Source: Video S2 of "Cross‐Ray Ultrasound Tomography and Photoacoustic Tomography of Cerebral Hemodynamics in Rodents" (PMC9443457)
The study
The authors build CRUST, an ultrasound method that sends spherical waves from one transducer and detects scattered waves with a full ring array, and combine it with photoacoustic tomography to image the brains of anaesthetised mice (C57, male, 7 weeks).

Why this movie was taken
It maps cerebral blood flow velocity, label-free, through the intact scalp and skull during one cycle of electrical hindlimb stimulation (2 Hz pulses, 2 mA). Coloured maps overlie a greyscale vessel image. Top left: absolute velocity |v| (0.5 to 3.9 mm/s). Top middle: change in absolute velocity (-0.05 to 0.15 mm/s). Top right: change in velocity vectors (0 to 0.15 mm/s). Bottom: mean velocity in vessels within two areas selected from a stimulus-correlation map (blue, left axis; green, right axis; the axis ranges differ). Dashed boxes with mouse icons mark stimulation of one hindlimb (about 10 to 30 s), then the other (about 65 to 85 s). The clock runs from 0 to 109 s. Field of view about 7 mm; no scale bar.

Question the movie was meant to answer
Does blood flow velocity in the brain vessels change with hindlimb stimulation, and if so where and when?

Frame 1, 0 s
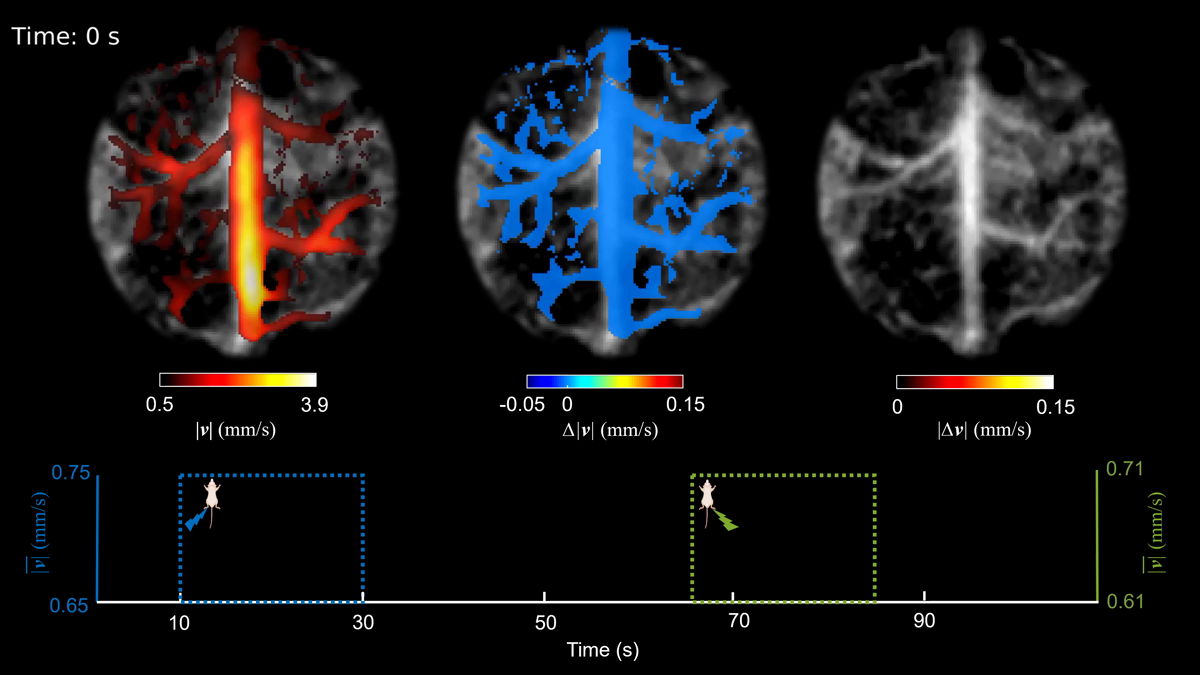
The system is the blood supply of the cerebral cortex in an anaesthetised mouse, seen through intact scalp and skull by ultrasound, probably scattered largely by moving red blood cells. The trunk along the midline is most likely the superior sagittal sinus, with cortical veins draining into it from both hemispheres. Blood arrives through pial arteries, passes through penetrating arterioles and capillaries too fine to resolve here, and leaves by these veins. In other rodent work, active neurons and astrocytes signal to arteriolar smooth muscle and capillary pericytes, which relax within a second or two so that local flow rises: neurovascular coupling. Hindlimb shocks should activate mainly the opposite somatosensory cortex, so stimulating each limb in turn tests whether faster flow switches sides.

The brain is now at rest, 10 s before the first stimulus. Blood already moves at several mm/s in the sinus but much more slowly in its tributaries. Speed climbs along the sinus toward one end, as expected if veins keep adding blood on the way to the caudal outflow. The speed-change map is uniform near zero, the vector-change map is empty and neither trace has begun, so this frame serves as the reference. The coming changes, at most about 0.15 mm/s on these scales, will be small against resting sinus flow.

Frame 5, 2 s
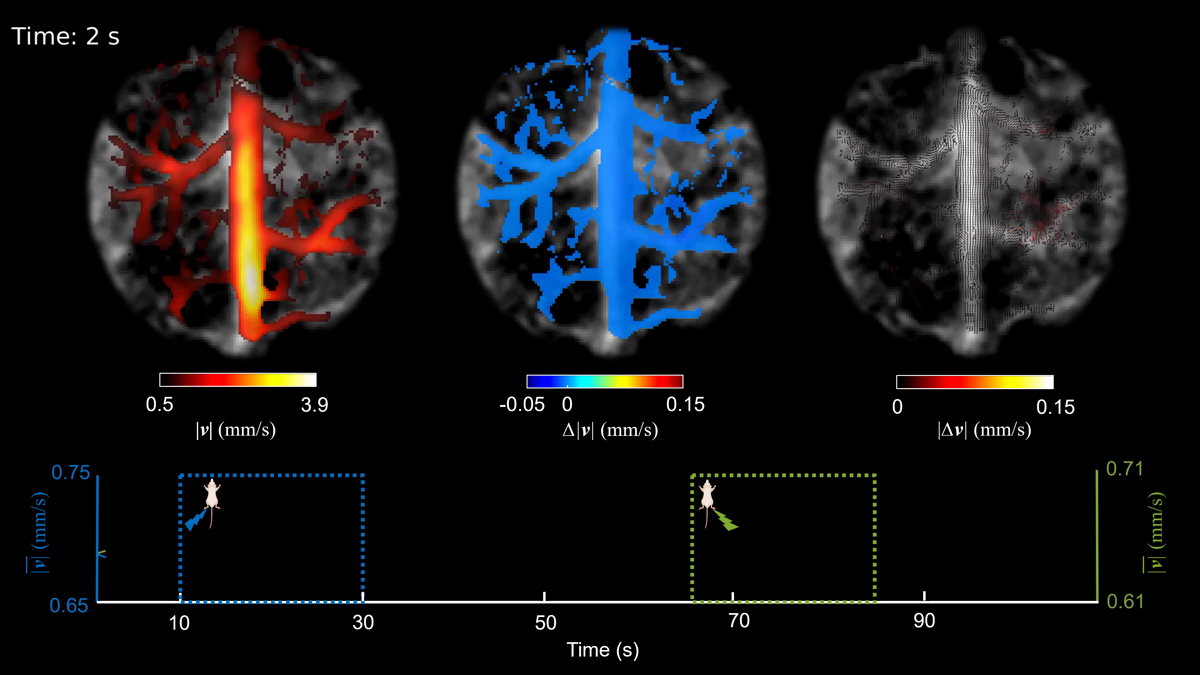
The cortex is still at rest, with the first shock 8 s away, so any change now reflects the circulation's own variability rather than a response to the limb. Flow holds steady in the sinus and most tributaries, where the newly drawn change vectors stay close to zero. The exception is the branch point of the large tributary joining the sinus near its fast end: vectors there reach a few hundredths of a mm/s, while the speed map dips only slightly. Spontaneous arteriolar vasomotion upstream could cause this, since vessels of anaesthetised rodents often oscillate near 0.1 Hz, but measurement noise in slow flow is just as plausible, and one time point cannot separate them.

Both traces have just begun, near 0.69 and 0.65 mm/s. These low means suggest that the selected areas sample small, slow vessels rather than the sinus, which is where a local neurovascular response would be expected to appear.

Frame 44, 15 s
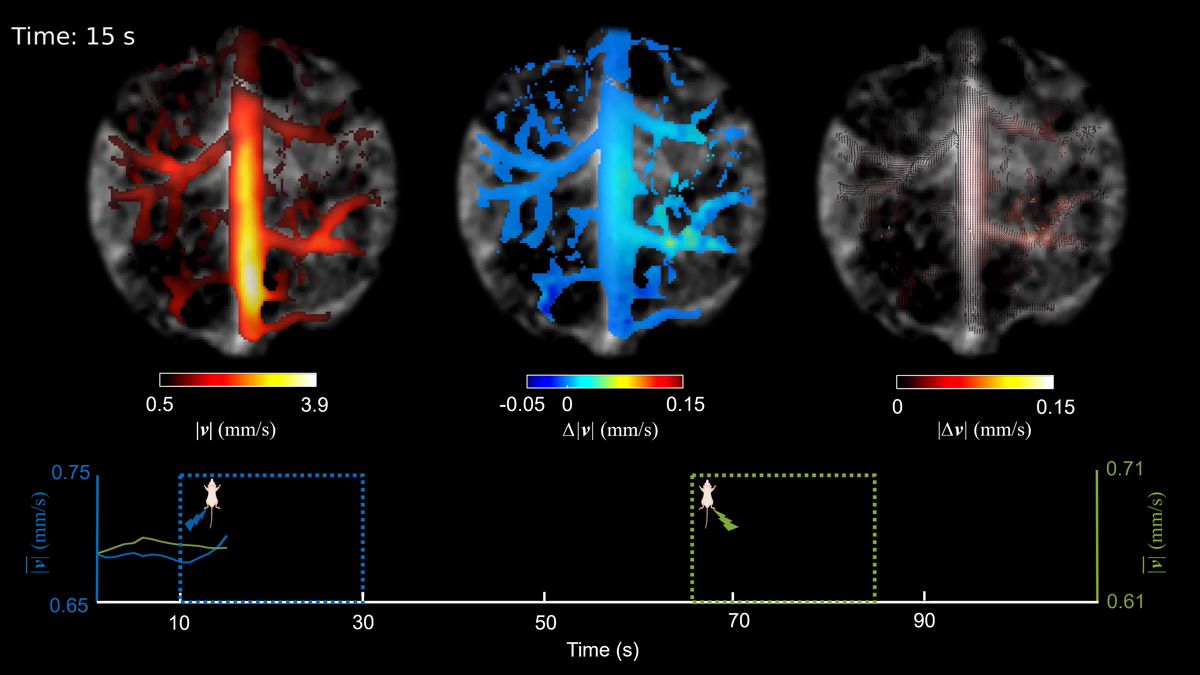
The cortex has probably begun its neurovascular response to the first limb. Before the shocks, small fluctuations came and went in both hemispheres, including the branched tributary noted earlier, which was still slightly slow at 12 s, after stimulation began. By 15 s, tributaries across the hemisphere opposite the stimulated limb have sped up by about 0.01 mm/s on average, and by up to about 0.04 mm/s in spots at that branch point. The other hemisphere stays near baseline.

The first area's trace turns upward just after onset, from about 0.68 to 0.70 mm/s, exceeding its earlier wobble at about 13 to 14 s, while the second area's trace drifts slightly down. Activated somatosensory neurons have probably dilated their arterioles, and the extra blood is now leaving through veins; in other work, veins distend slowly, so early inflow appears mainly as speed.

The sinus speeds up mainly along its flank facing the responding hemisphere, by about 0.015 mm/s, perhaps because laminar flow keeps tributary blood on its own side. Its caudal end changes little so far.

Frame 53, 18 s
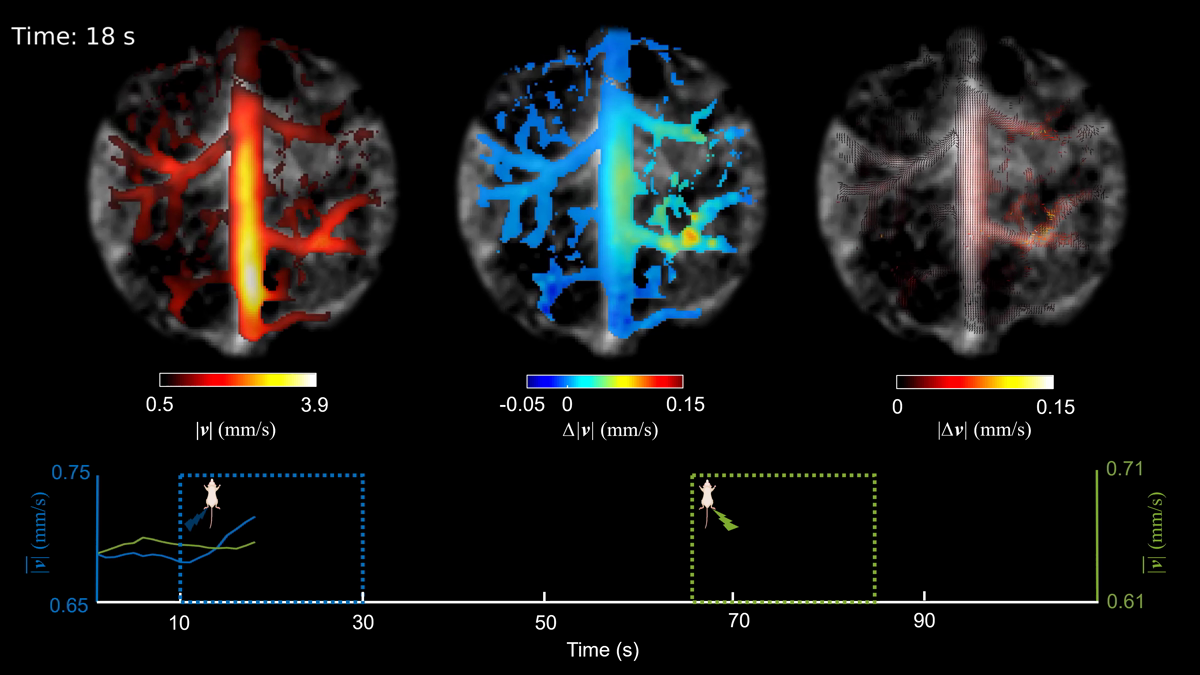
The cortex opposite the stimulated limb is deepening its hyperaemic response eight seconds into the shocks. Blood speeds up most at the large tributary's branch point, now by about 0.1 mm/s, and by roughly half that in the more rostral tributary and the small vessels between them. The large tributary's outermost tips barely change, so the extra blood probably enters from small veins near the junction, close to the active hindlimb area.

The first area's mean climbs steadily to about 0.715 mm/s, some 5% above rest, and has not levelled off. Sustained neural drive is probably keeping the arterioles dilated. The opposite hemisphere's tributaries stay near baseline, and the second area's slight upturn remains within its earlier wobble, which argues against a general rise in blood pressure.

The sinus flank facing the response has sped up further, yet its caudal end has not. Added inflow should carry downstream, so laminar streaming alone explains this poorly; a wider channel there or spatial smoothing of the velocity estimate may contribute.

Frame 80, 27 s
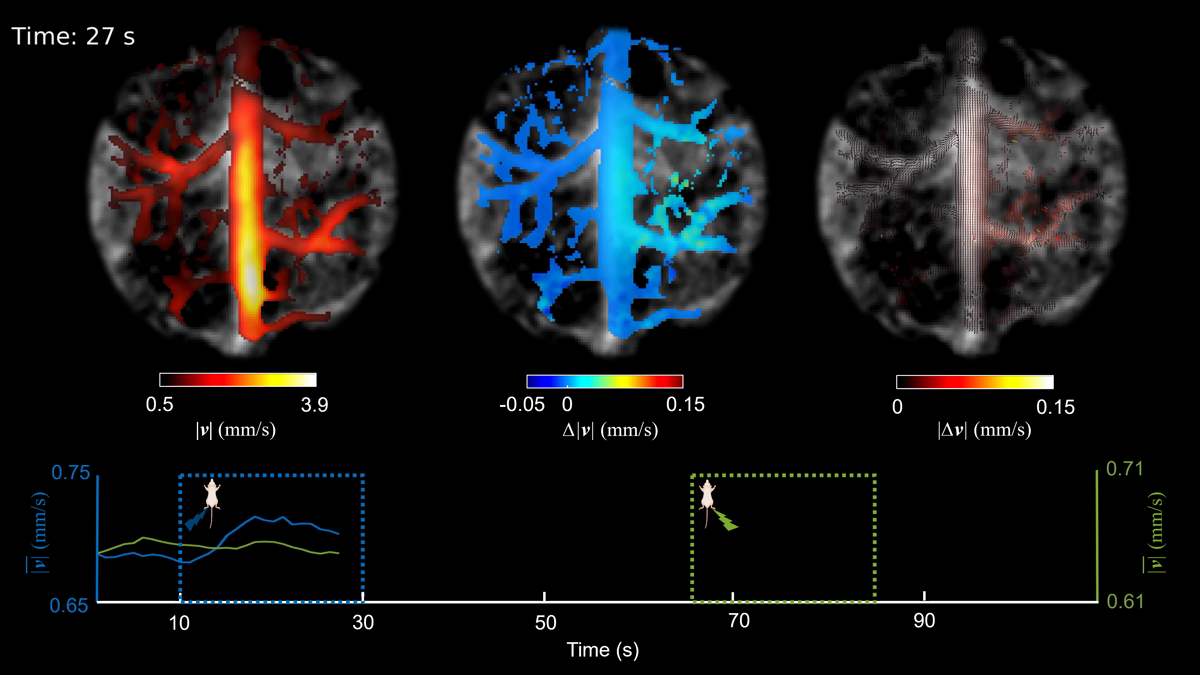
The hyperaemic response has passed its peak and is partly fading, although the shocks continue until about 30 s. The climb seen at 18 s stopped there: the first area's mean holds a short plateau near 0.716 mm/s, with nearly equal crests at about 18 and 21 s, then slips to about 0.703, still above its resting 0.68 to 0.69.

The fine vessels just rostral to the large tributary's branch point reach their greatest gain only around 21 to 23 s, whereas the branch point itself is already slowing by 23 s. By 27 s both have lost roughly half their gain and the sinus flank about two thirds, although the fine vessels stay among the fastest relative to rest. Repeated shocks may have made cortical neurons adapt, letting arterioles partly reconstrict. Slowly distending veins could also lower speed without lowering flow. However, the sinus flank slows too, and since stiff dura limits sinus widening, some real fall in outflow seems likely; vessel diameters would be needed to settle this.

The opposite hemisphere stays near baseline, and the second area's small dip remains within its earlier wobble.

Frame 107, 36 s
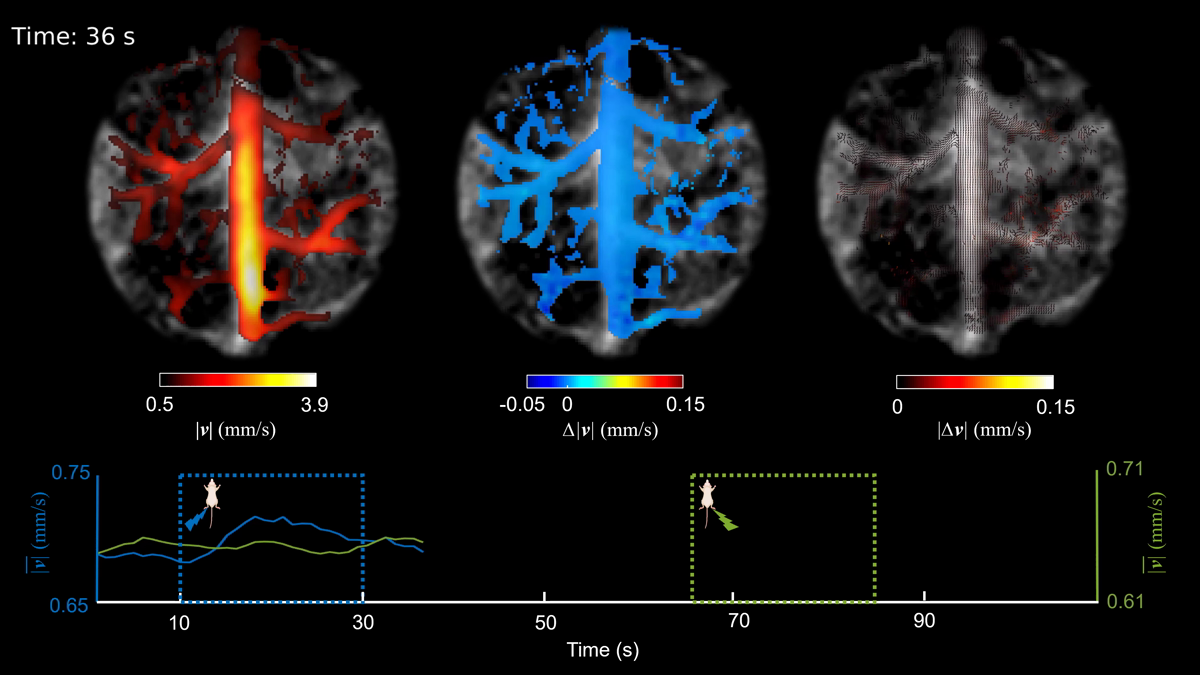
The cortex opposite the first limb is returning to rest now that the shocks have stopped, with its extra venous outflow almost gone by 36 s. The first area's mean slips to about 0.698 mm/s by 30 s, holds until roughly 33 s, then drops to about 0.69, at the top of its resting range. Once sensory drive ends, arteriolar smooth muscle probably regains its tone over a few seconds, as in other rodent work.

The large tributary's branch point and the fine vessels beside it still hold the largest gain, about 0.02 mm/s, near 32 s, which fits that site being nearest the active cortex. Otherwise the vessels of this side fade together: by 34 to 35 s the rostral tributary, sinus flank, branch point and fine vessels all keep 0.005 to 0.01 mm/s, and most of that is lost in the next second. Such a joint fall suggests that inflow to the whole region drops, not that one vein empties before another. Patches at the branch point now run slightly below rest; this could be a post-stimulus undershoot, but the 2 s dip there was similar.

Tributaries in the opposite hemisphere speed up slightly, and the second area reaches about 0.658 mm/s near 33 s. That only matches its pre-stimulus high, so vasomotion or noise is likelier than a response.

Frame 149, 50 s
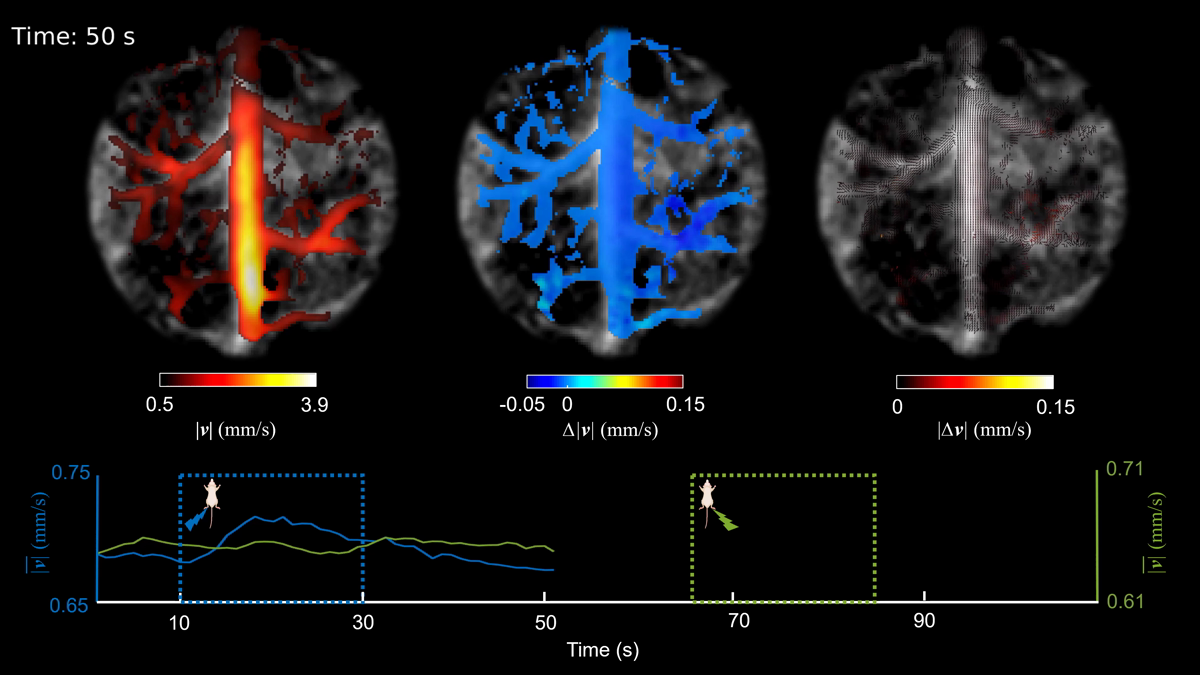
The cortex opposite the first limb has passed through its resting level into what looks like a post-stimulus undershoot. The first area's mean falls quickly until about 38 s, then more slowly, dropping below its pre-stimulus low of about 0.681 mm/s after roughly 43 s and reaching 0.675 by 50 s, almost level. The slow patches I compared with the 2 s dip have spread and persisted, so noise alone now explains them less well.

Slowing is strongest, at about 0.01 to 0.02 mm/s, in the large tributary's branch point and the fine vessels beside it, where the gain was greatest. Arterioles may have constricted past resting tone: in mice, an undershoot in blood volume a few seconds after whisker stimulation depends on type-I nNOS interneurons, which express the vasoconstrictor neuropeptide Y (PMC12604857). Still-distended veins could also slow blood, but the neighbouring sinus flank slows too, hinting at reduced outflow; baseline drift remains possible.

The opposite hemisphere's larger tributaries stay near rest, and the second area ends near 0.65 mm/s, within its earlier range. A small caudal cluster there flips from slow to slightly fast around 45 s, perhaps noise in slow flow.

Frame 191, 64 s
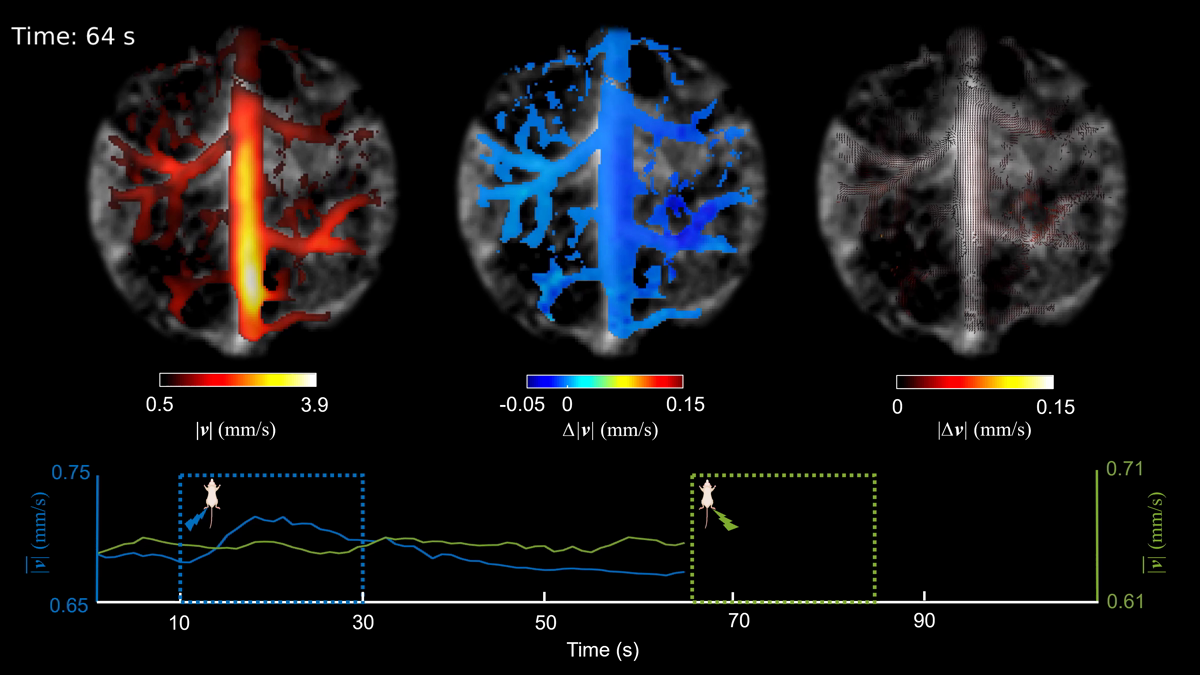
The cortex opposite the first limb stays in its slowed state, with no clear recovery 34 s after the shocks ended. The first area's mean eases from about 0.674 to 0.671 mm/s, and the large tributary's branch point and nearby fine vessels remain slowest relative to rest. Post-stimulus undershoots in other work can last tens of seconds, so sustained arteriolar constriction is possible, but a shifted local baseline now explains the trace about as well. A brain-wide fall in perfusion fits poorly, because the opposite hemisphere does not slow with it.

There, the rostral tributary tree speeds up slightly around 57 to 61 s, then partly settles. The second area's mean crests near 0.66 mm/s at 59 s and ends near 0.656, all before the second limb is shocked. Similar crests at about 6 and 33 s suggest slow spontaneous fluctuation, though three are too few to prove a rhythm. A convincing second response should therefore clearly exceed 0.66 mm/s. The caudal cluster flips back to slow, supporting noise.

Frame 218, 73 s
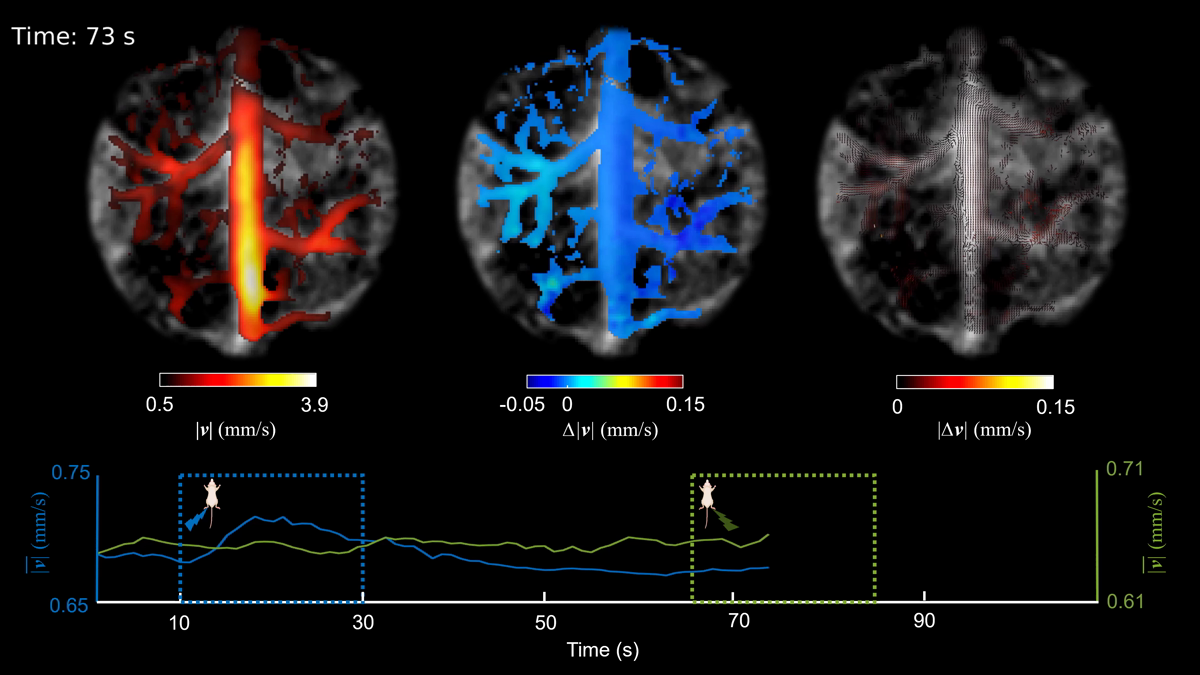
The cortex opposite the second limb may be starting its hyperaemic response, about eight seconds into the new shocks, but the evidence is still thin. Its rostral tributary tree speeds up to roughly 0.01 mm/s above rest, with change vectors strengthening along its branches, while the sinus flank beside it shows no clear gain. The second area's mean first dips to about 0.653 mm/s near 71 s, then climbs to about 0.661 by 73 s.

That only just reaches the 0.66 mm/s of earlier spontaneous crests, so vasomotion remains a rival explanation. If this is neurovascular coupling, it is later and so far weaker than the first response, which was rising within two or three seconds. Anaesthetic depth, electrode contact or how well this area samples the active cortex could explain the difference.

The first hemisphere stays slow, although its mean edges up to about 0.676 mm/s, perhaps a slight recovery. The small caudal cluster in the second hemisphere turns partly fast in the same seconds as the rostral tree; it has flipped before, so this may be noise, but it could also belong to the same response.

